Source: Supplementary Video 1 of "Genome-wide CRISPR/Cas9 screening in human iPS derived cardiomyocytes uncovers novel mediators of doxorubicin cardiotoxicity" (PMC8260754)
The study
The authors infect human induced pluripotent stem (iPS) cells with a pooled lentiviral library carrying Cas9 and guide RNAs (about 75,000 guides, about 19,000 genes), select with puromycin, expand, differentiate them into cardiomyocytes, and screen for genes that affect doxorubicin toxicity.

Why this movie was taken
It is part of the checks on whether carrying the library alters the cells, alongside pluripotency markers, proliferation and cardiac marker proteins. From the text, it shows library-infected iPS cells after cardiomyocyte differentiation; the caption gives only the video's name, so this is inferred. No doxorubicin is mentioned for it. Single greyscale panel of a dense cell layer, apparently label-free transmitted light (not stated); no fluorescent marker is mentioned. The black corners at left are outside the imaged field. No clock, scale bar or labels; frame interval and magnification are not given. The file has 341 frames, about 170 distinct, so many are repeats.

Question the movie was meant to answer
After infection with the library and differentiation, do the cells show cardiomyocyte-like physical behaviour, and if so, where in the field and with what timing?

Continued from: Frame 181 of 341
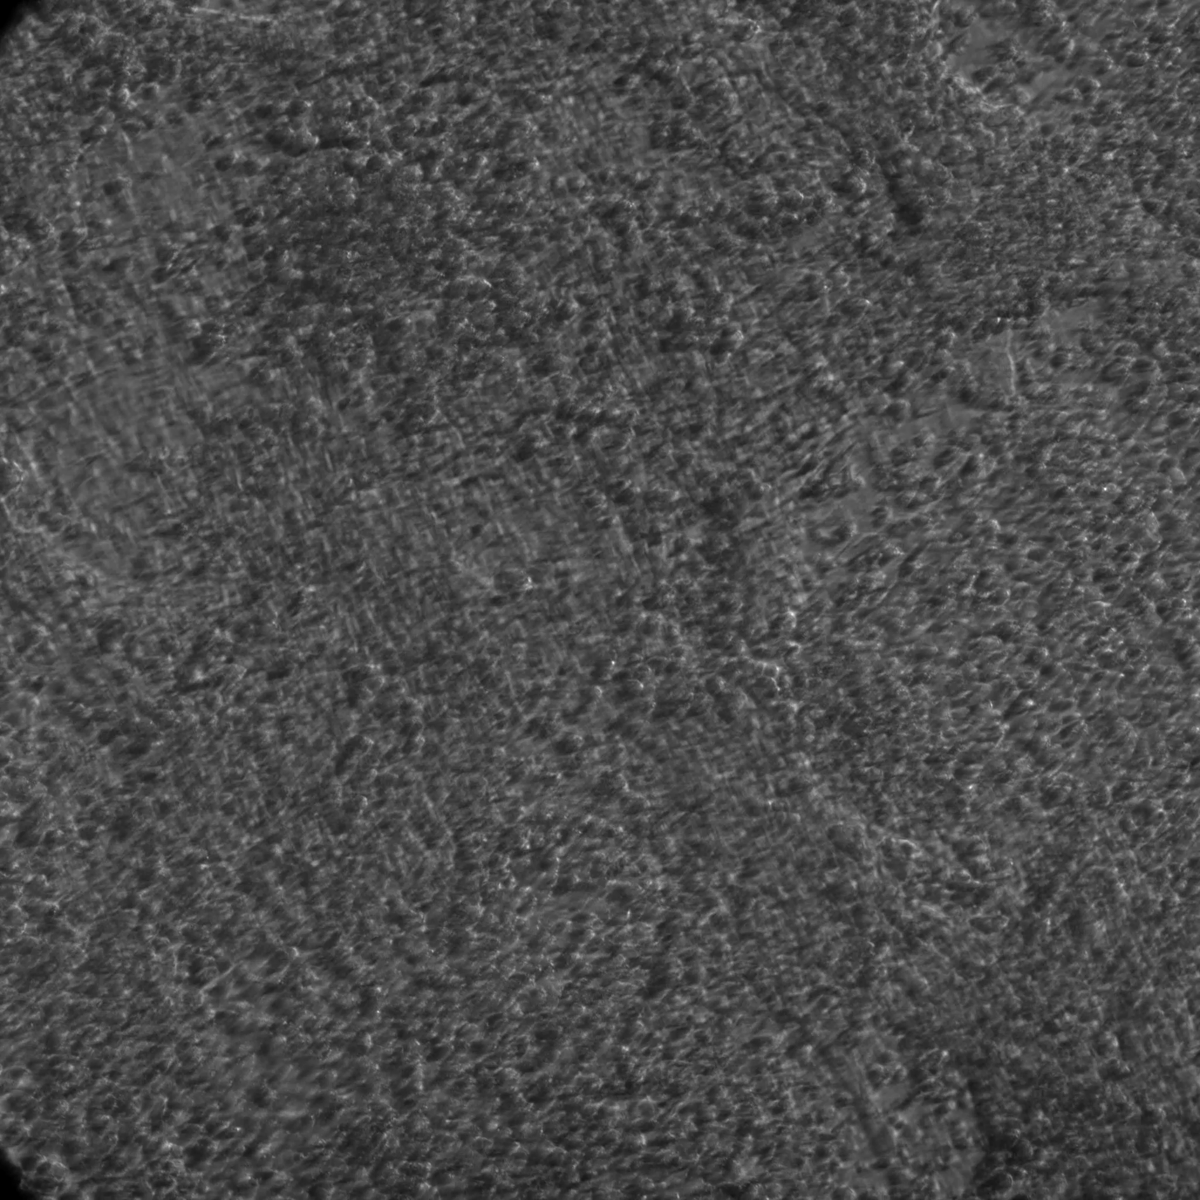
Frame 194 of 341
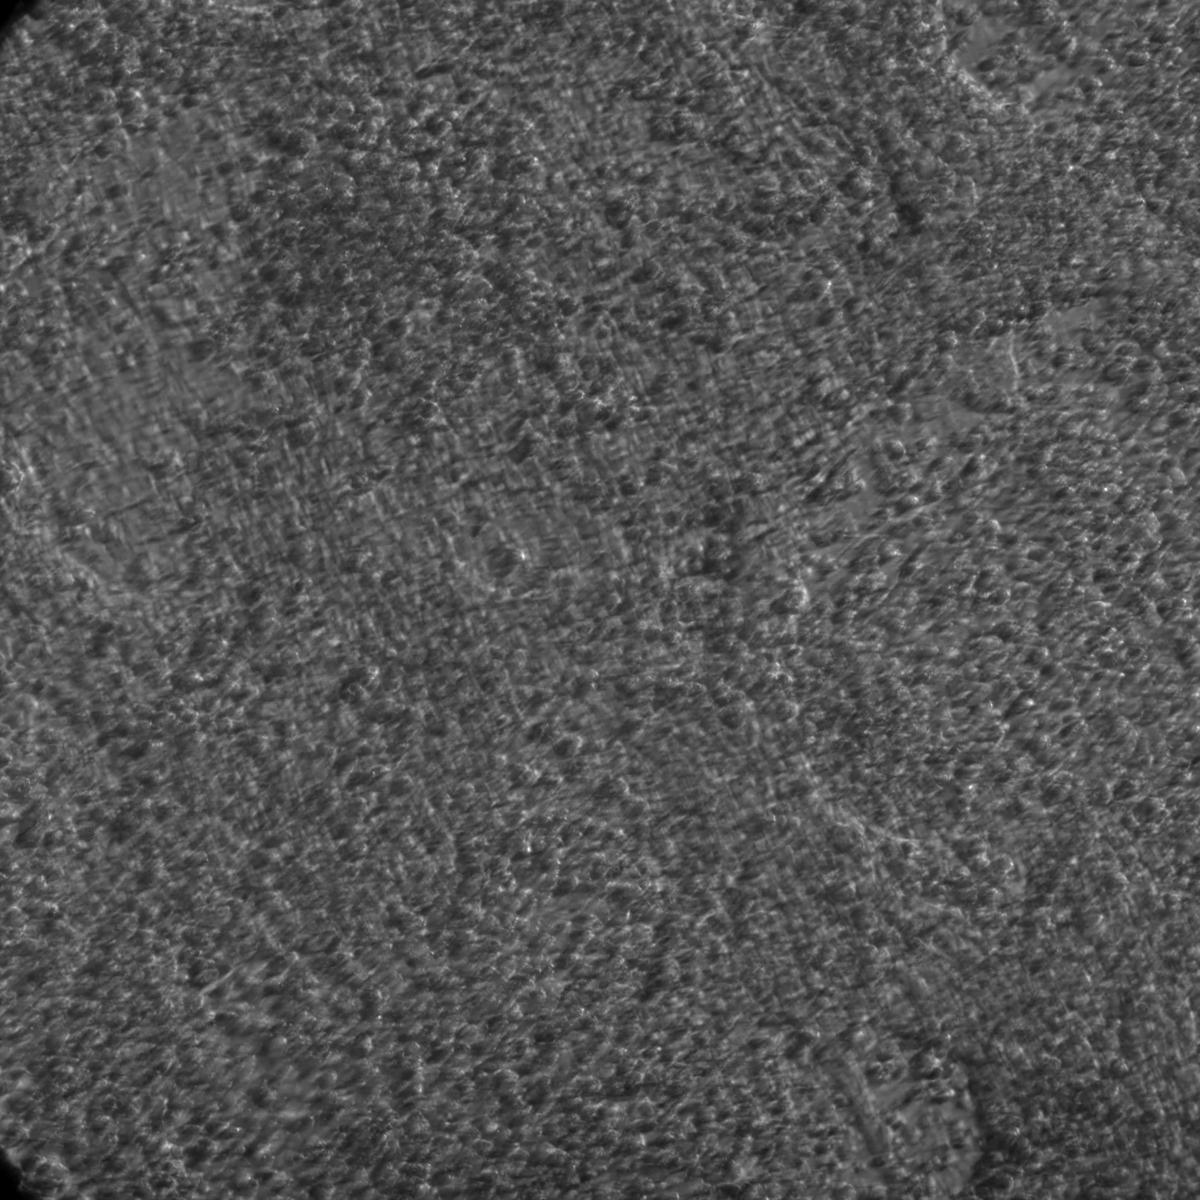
The layer relaxes from the beat that began near frame 177, and the lower-right patch lets go first. The central cells stay shortened to 184. By 185 the lower-right patch has mostly recoiled and the centre has begun to release, though cells around the rounded body and in the smooth left patch are still close to their most displaced. Most central recoil falls between there and 190, as the rounded body regains its dark centre and the cells above it regroup; by 194 its bright spot is back and the ring-like cell just to the right has lost its outline, as in earlier pauses.

This order repeats the order of shortening, which fits each territory running its own calcium transient, one started slightly after the other: calcium stays high enough to keep myosin cycling, then falls, and stretched titin, matrix and neighbours restore the tissue. One image every four or five file frames still prevents a true rate. The thread-like edge and lower-left streaks hold, so the recoil remains regional.

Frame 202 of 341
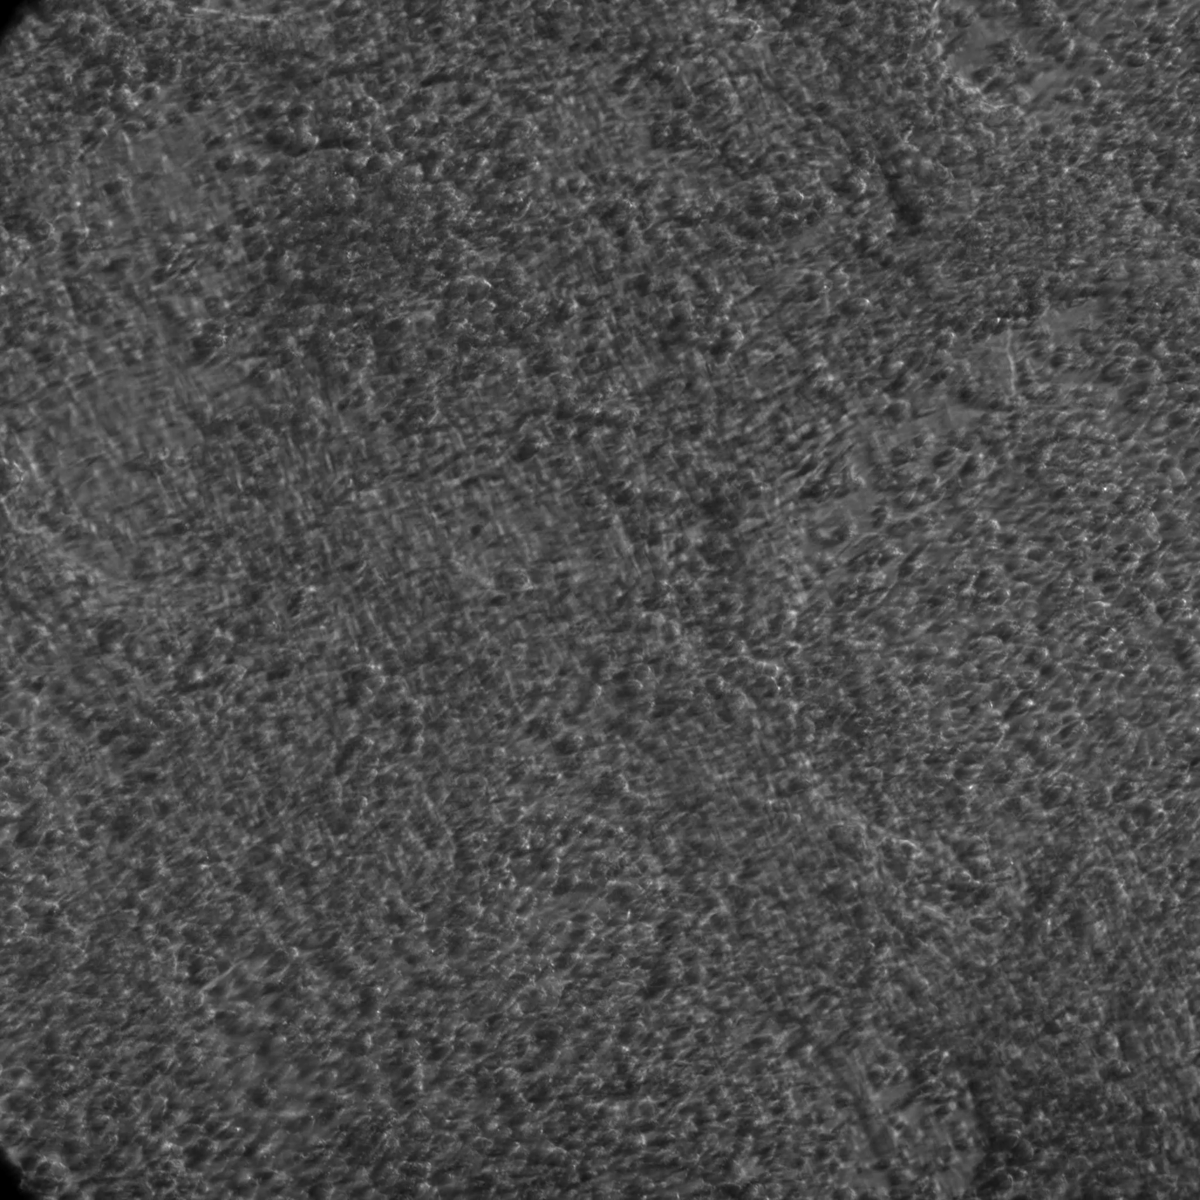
The layer pauses in diastole, then contracts again, extending the resumed rhythm by one more beat. The central cells do not move before frame 201, but at 198 the lower-right patch has begun to draw together, about a quarter of its full shortening, while everything above it is still at rest. This is the earliest moment of a beat seen so far, and it shows where the motion begins. By 202 both territories are strongly contracted: the rounded body is a faint trace, the cells above it have regrouped along new curved edges, and the ring-like cell to the right is clear.

Probably pacing cells at or beyond the lower-right patch reached threshold after the pause, and calcium release then re-engaged myosin in the central group. The cells above the rounded body do not lead.

The central beat starts about 21 file frames after the one near 179, within the usual range. The thread-like edge and lower-left streaks hold, so shortening is still regional.

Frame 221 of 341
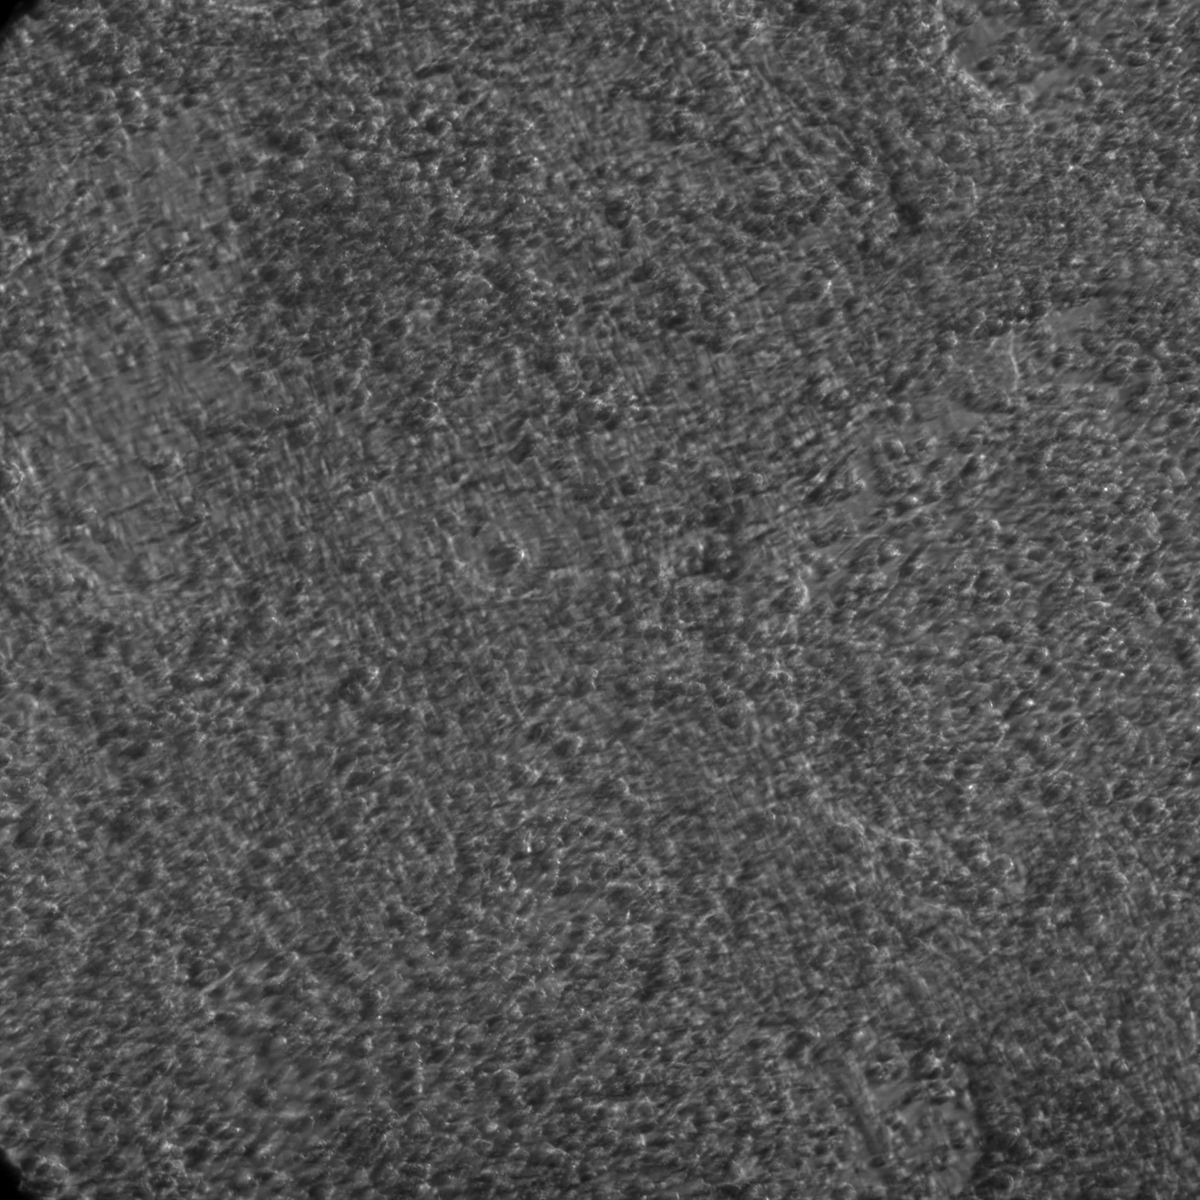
The layer holds the beat seen at frame 202, then relaxes into another diastolic pause. At 207 the lower-right patch is already more than half recoiled, while the central and upper-left cells remain shortened and the cells around the rounded body are, if anything, displaced a little further. Most central recoil comes by 211, when the rounded body's dark centre returns, and its resting bright spot is back by 215. From 220 the layer is at rest. The ring-like cell to the right loses its outline with the centre.

Falling calcium probably lets myosin release actin first at lower right and then in the centre, while SERCA refills the sarcoplasmic reticulum for the next beat. The small extra displacement at 207 probably reflects the centre pulling against a lower-right patch that has stopped pulling back, so it need not mean more calcium or stronger shortening. The thread-like edge and lower-left streaks hold, so the recoil is still regional.

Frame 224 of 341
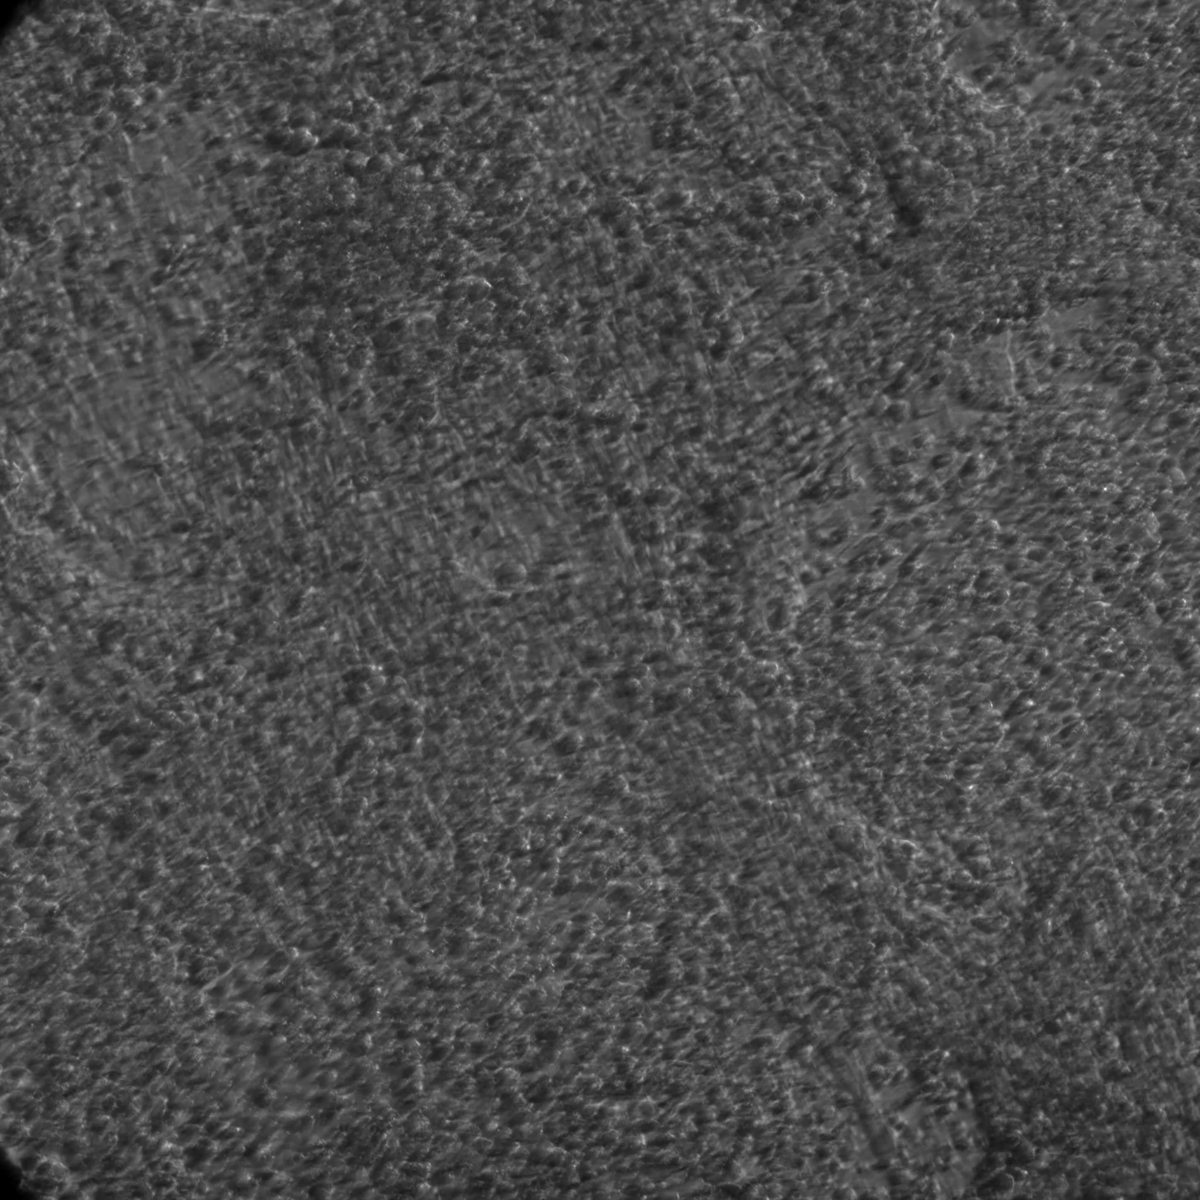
The layer leaves diastole and contracts again, and this time both territories are caught at about the same stage. At frame 224 the lower-right patch and the central and upper-left cells are each about three quarters shortened. The rounded body loses its dark centre and bright spot but stays close to its resting place as a faint outline, while the cells above and to its right regroup. The tissue there moves only a small fraction of the body's width, so its fading probably owes more to cells thickening or tilting out of focus than to being dragged far. The ring-like cell to the right is clearer again.

Pacing cells have probably reached threshold again, releasing enough calcium for myosin to shorten the coupled group. The central beat begins about 22 file frames after the one near 200, the usual spacing. With no earlier intermediate image the leader cannot be named, but the lower-right patch no longer has the full-image lead it showed near 177, so its head start may have shrunk.

The thread-like edge and lower-left streaks hold, so the shortening remains regional.

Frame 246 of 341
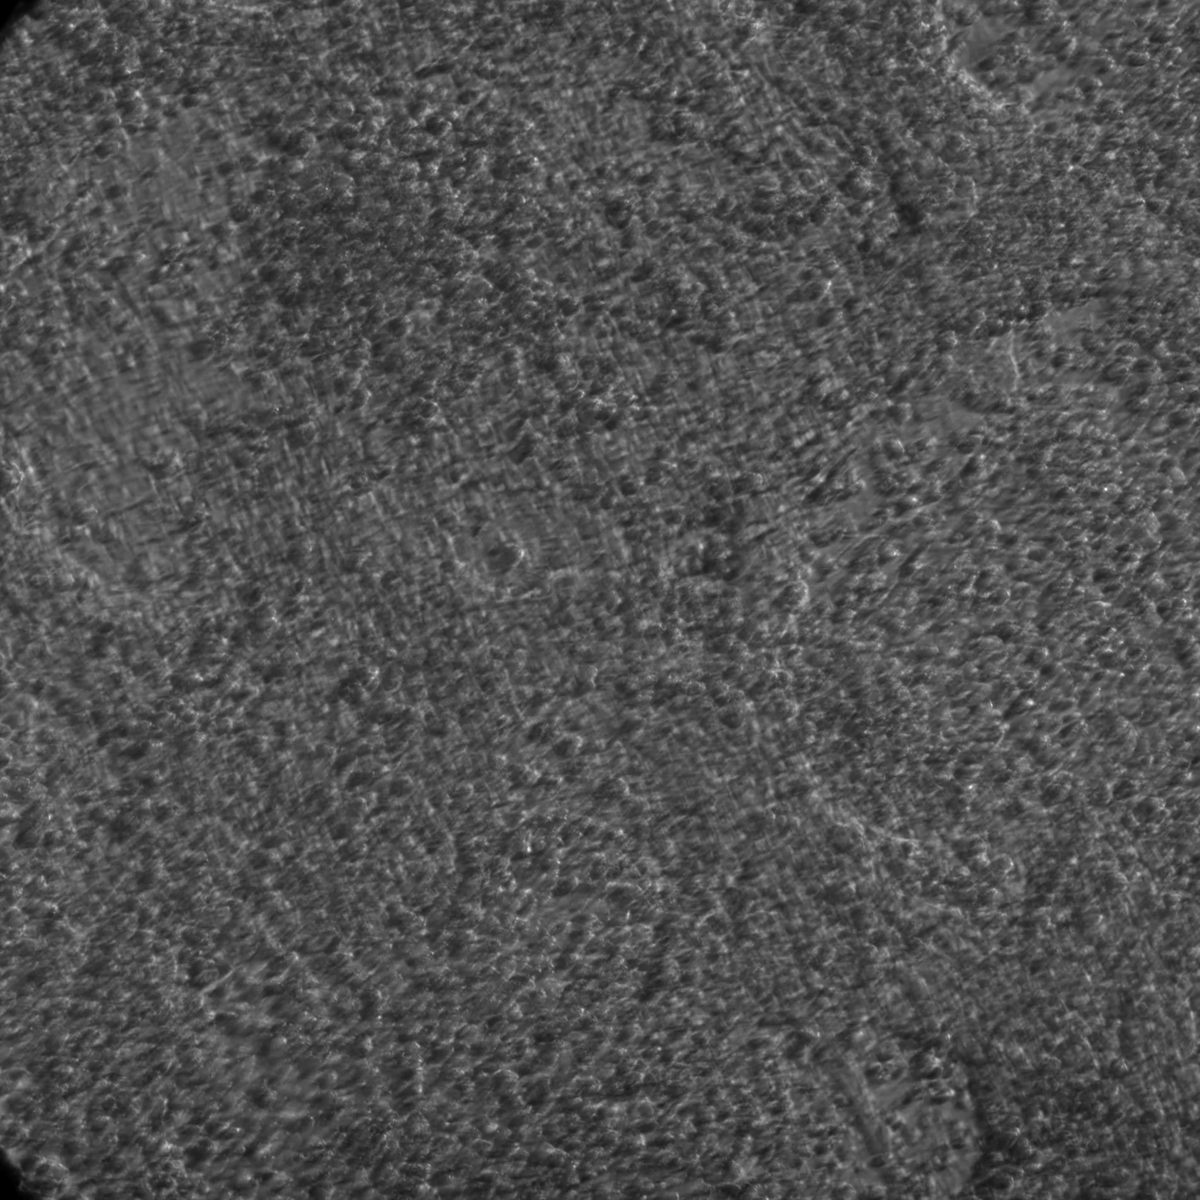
The layer completes the beat that began by frame 224 and relaxes into another diastolic pause. The central and upper-left cells reach full shortening by 228, when the cells above the rounded body regroup again and the body is displaced with a small bright spot at its edge. One image is held to 231. By 232 the centre is more than half recoiled and the lower-right patch nearly back, so the patch still releases slightly first; by 237 both are nearly at rest, and through 246 they barely move. The ring-like cell to the right has again lost its outline, so it returns with the centre.

Probably calcium has been cleared, myosin has let go, and stretched titin, matrix and neighbours have restored the tissue while the pacing cells drift toward threshold.

The body's bright spot appears in contraction as well as rest, so its dark centre and position are better signs of phase. The thread-like edge and lower-left streaks hold, so the recoil is still regional.

